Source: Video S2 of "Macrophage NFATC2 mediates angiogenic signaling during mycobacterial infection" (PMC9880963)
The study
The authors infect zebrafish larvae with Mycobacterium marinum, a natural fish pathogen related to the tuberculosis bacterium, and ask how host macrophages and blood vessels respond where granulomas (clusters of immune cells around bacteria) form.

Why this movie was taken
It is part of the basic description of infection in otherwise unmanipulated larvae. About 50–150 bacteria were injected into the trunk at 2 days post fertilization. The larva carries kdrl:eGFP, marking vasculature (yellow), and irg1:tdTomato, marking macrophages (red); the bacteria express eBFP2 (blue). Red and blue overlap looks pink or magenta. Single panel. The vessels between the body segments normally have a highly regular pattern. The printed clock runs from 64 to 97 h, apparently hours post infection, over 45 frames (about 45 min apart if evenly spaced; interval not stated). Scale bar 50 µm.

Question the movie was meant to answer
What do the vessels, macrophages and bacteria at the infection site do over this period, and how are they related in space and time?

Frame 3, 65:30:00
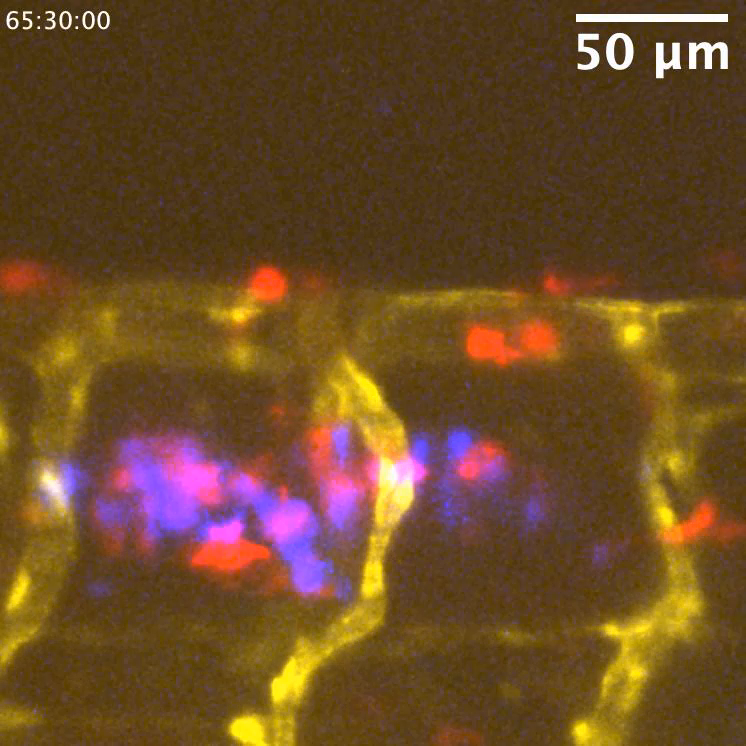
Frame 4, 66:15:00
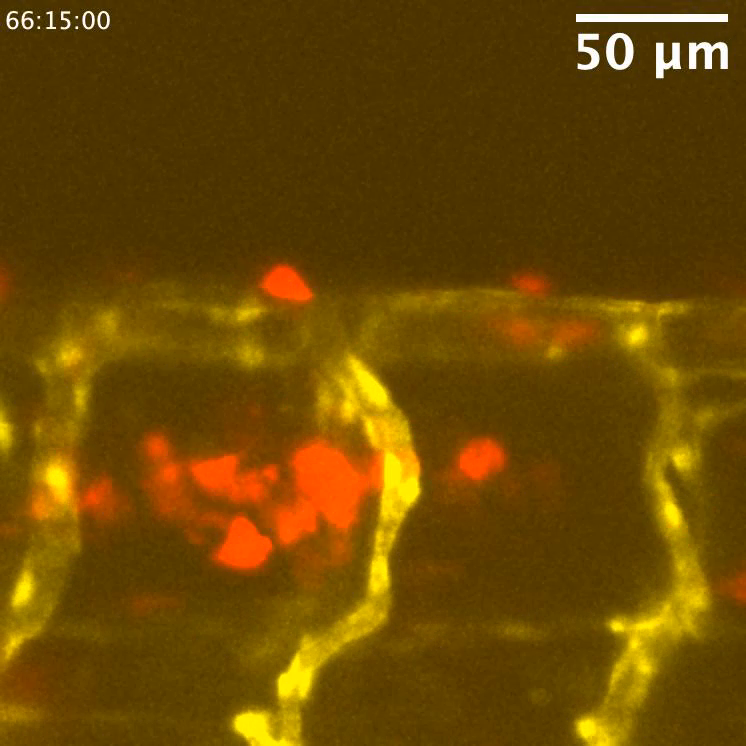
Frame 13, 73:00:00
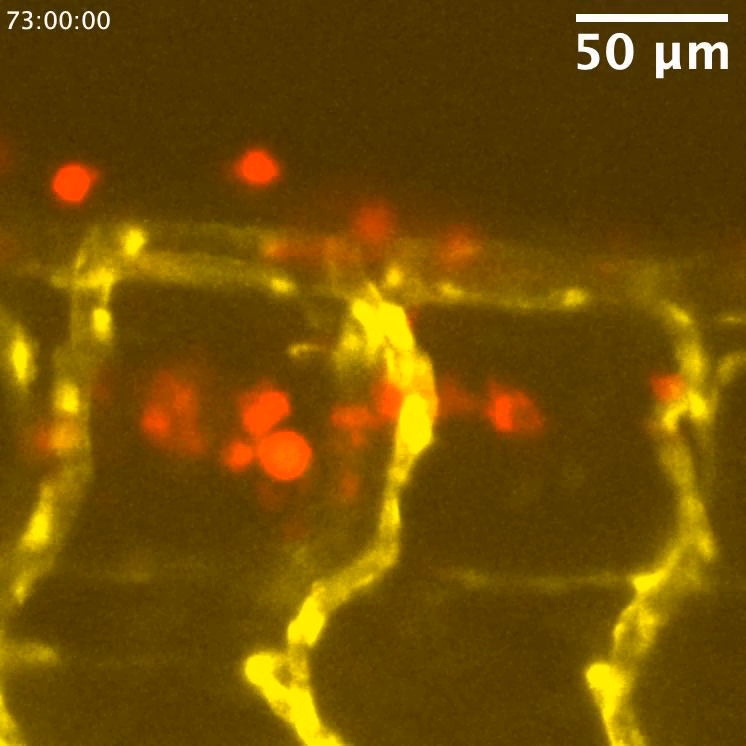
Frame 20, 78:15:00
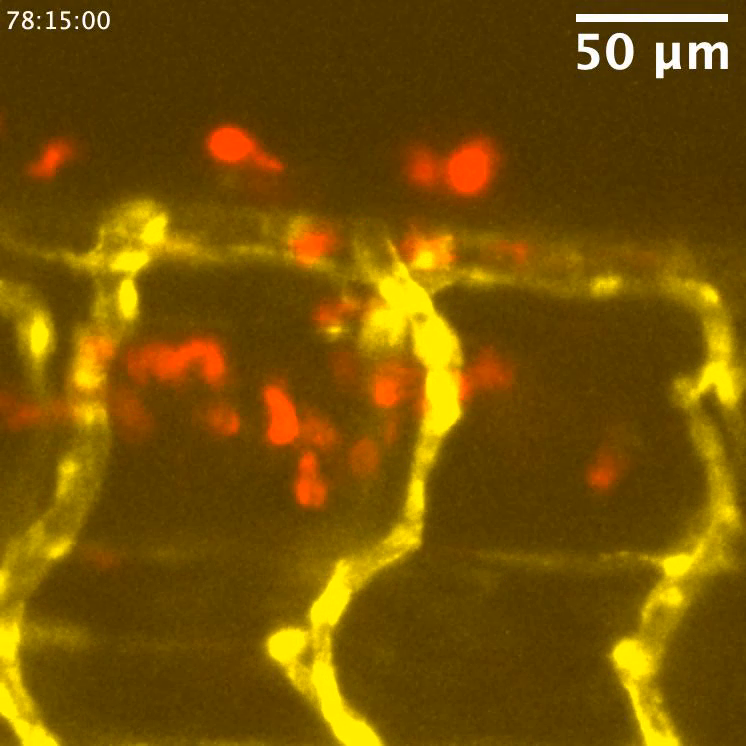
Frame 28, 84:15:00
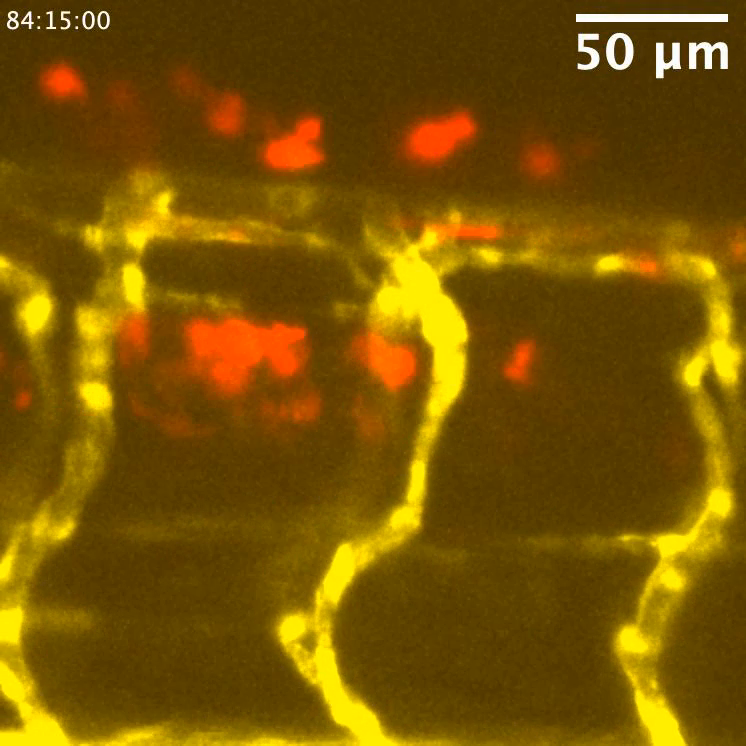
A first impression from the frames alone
The apparently less infected neighbour carries small bacterial spots near its own side branch. Seen: in several of the frames with bacterial imaging (for example 67:45, 72:15, 76:45, 79:00, 88:00), a small eBFP2 spot coincides with or touches this vessel near its lateral branch, separate from the main mass. The vessel's other regions do not show it. Inference: this vessel is not a clean internal control, because its side branch may also be associated with bacteria, possibly a tiny second focus. The branch was present at 64 h, so order cannot be determined.

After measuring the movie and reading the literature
A tiny bacterial spot beside the neighbouring vessel
In one fish, one blue (probably bacterial) speck a few micrometres wide overlaps or lies against the fork of the next-door blood vessel in all 15 bacterial frames, so that vessel is not a zero-bacteria comparison, but nothing shows that the speck touches it in depth or made it branch.

Three things could not be tested: depth, whether the blue object is live bacteria, and whether branching goes with such spots in other larvae. All claims concern one spot in one fish.

The first reader suspected that the less infected vessel to the right of the granuloma carries bacteria of its own. A single blue spot, a few micrometres across, overlies that vessel's dorsal fork in 15 of 15 frames with the bacterial channel. Its peak is about 10–22 local standard deviations above background and exceeds blank tissue in each frame. It is not vessel light leaking into blue: brighter vessel is slightly darker in blue, and the ventral side branch is blue-negative in 15 of 15 frames. As the fish shifted by 52 µm, the spot went with it, staying near the vessel outline in 14 of 15 frames.

Does it favour the vessel? There is no evidence for that. About a quarter of the surrounding tissue lies within 3 µm of a vessel in projection. The other satellite present throughout stays 12–33 µm away from vessels.

Is it free of macrophages? No resident red cell is seen in 43 of 43 frames, with real macrophages scoring far higher on the same measure. But red cells came within about 10 µm in frames 5 and 13, and faint red touches the fork in frame 13. Delivery or brief uptake is possible. Frame 12 onward is brighter than frames 3–9, with no later trend, so growth is not shown.

Did it cause branching? The fork exists before the first blue frame. Its left limb changes shape around frames 10–14, near the brightening and the macrophage visit, but that is one coincidence, with focus and rotation unresolved. Physiological sprouting from these vessels is known.

The caution about controls holds in reduced form. The right vessel has far less bacterial overlap, 0.5–2.9% of its pixels against 15–28% and 9–22%, but not zero. The paper, in the passages read, does not use it as a control. Its Figure 1D already shows the dot without comment, with blue left out of the merge, and Figures 2B, 2D and 3D show separate bacterial patches in other larvae.

Best reading: an ordinary small satellite of the injected infection, on or overlapping the next vessel (about 85% bacterial). The nearest published case, vessel-attached microcolonies in brain, is better resolved; what remains new is only the trunk location, in one fish.

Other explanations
1. Bleed-through from kdrl:eGFP: rejected, brighter vessel and the ventral branch are blue-negative in 15 of 15 frames. About 1%.
2. Noise or hot pixel: rejected, 15 of 15 and moves with tissue. Under 1%.
3. Autofluorescent pigment or debris: about 10%; no uninfected control with a blue channel.
4. Bacteria at another depth, overlapping in projection only: about 50%; chance overlap 22–27%.
5. Bacteria held in a macrophage: no resident red cell in 43 of 43 frames at the macrophage level, but red cells visited in 2 of 43 frames (within 15 µm), so delivery, uptake or a weak reporter cannot be excluded. Endothelial cell or neutrophil carriage untested.
6. The spot caused or attracted the branch: unsupported. The fork predates the first blue frame, the ventral branch has no blue, and physiological sprouts from intersegmental vessels are described. In its favour, the fork's left limb changes shape around frames 10–14, near the time the spot brightens and a macrophage visits; one event, and focus or rotation can do the same.
7. The fork is two overlapping vessels: plausible, not resolvable without z.

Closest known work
Nearest: PMC12862661 (opened, passages): blue M. marinum microcolonies on kdrl:GFP brain vessels, mostly outside myeloid cells, growing before crossing. Same: small macrophage-poor focus at a vessel. Differs: brain, intravenous route, vessel contact resolved. 
PMC7999171 (opened, passages): extracellular M. marinum in lumen and wall of retinal vessels. Differs in organ and route. 
PMC5362882 (opened, passages): trunk infection in kdrl:eGFP, with physiological intersegmental sprouts counted apart from granuloma vessels; no isolated spot in the passages read. 
PMC9880963 (source, opened): same dot in Fig. 1D, without comment. 
Left as new: only that a satellite overlaps one trunk intersegmental vessel over 31.5 h in one fish.

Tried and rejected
My earlier wording that red was never near the spot was too strong: frames 5 and 13 show red cells close by. Growth not claimed: the doubling comes at frame 12 with no later trend, while focus and image brightness change. Vessel preference not claimed: 1 of 2 satellites persistent in all 15 frames, chance about 1 in 4. A third, at the left edge from about frame 24, is 2–13 µm from vessel mask. A distal faint clump in frame 3 (x 599, y 553) is not detected in frame 6 and its fate is unknown. Phase-correlation registration drifted; spot-centred matching was rough. The first blank-zone control was contaminated by bacteria and replaced. Unmixing is unreliable where yellow saturates (negative red values). Searches found no paper on isolated spots at trunk vessels, which is weak evidence.

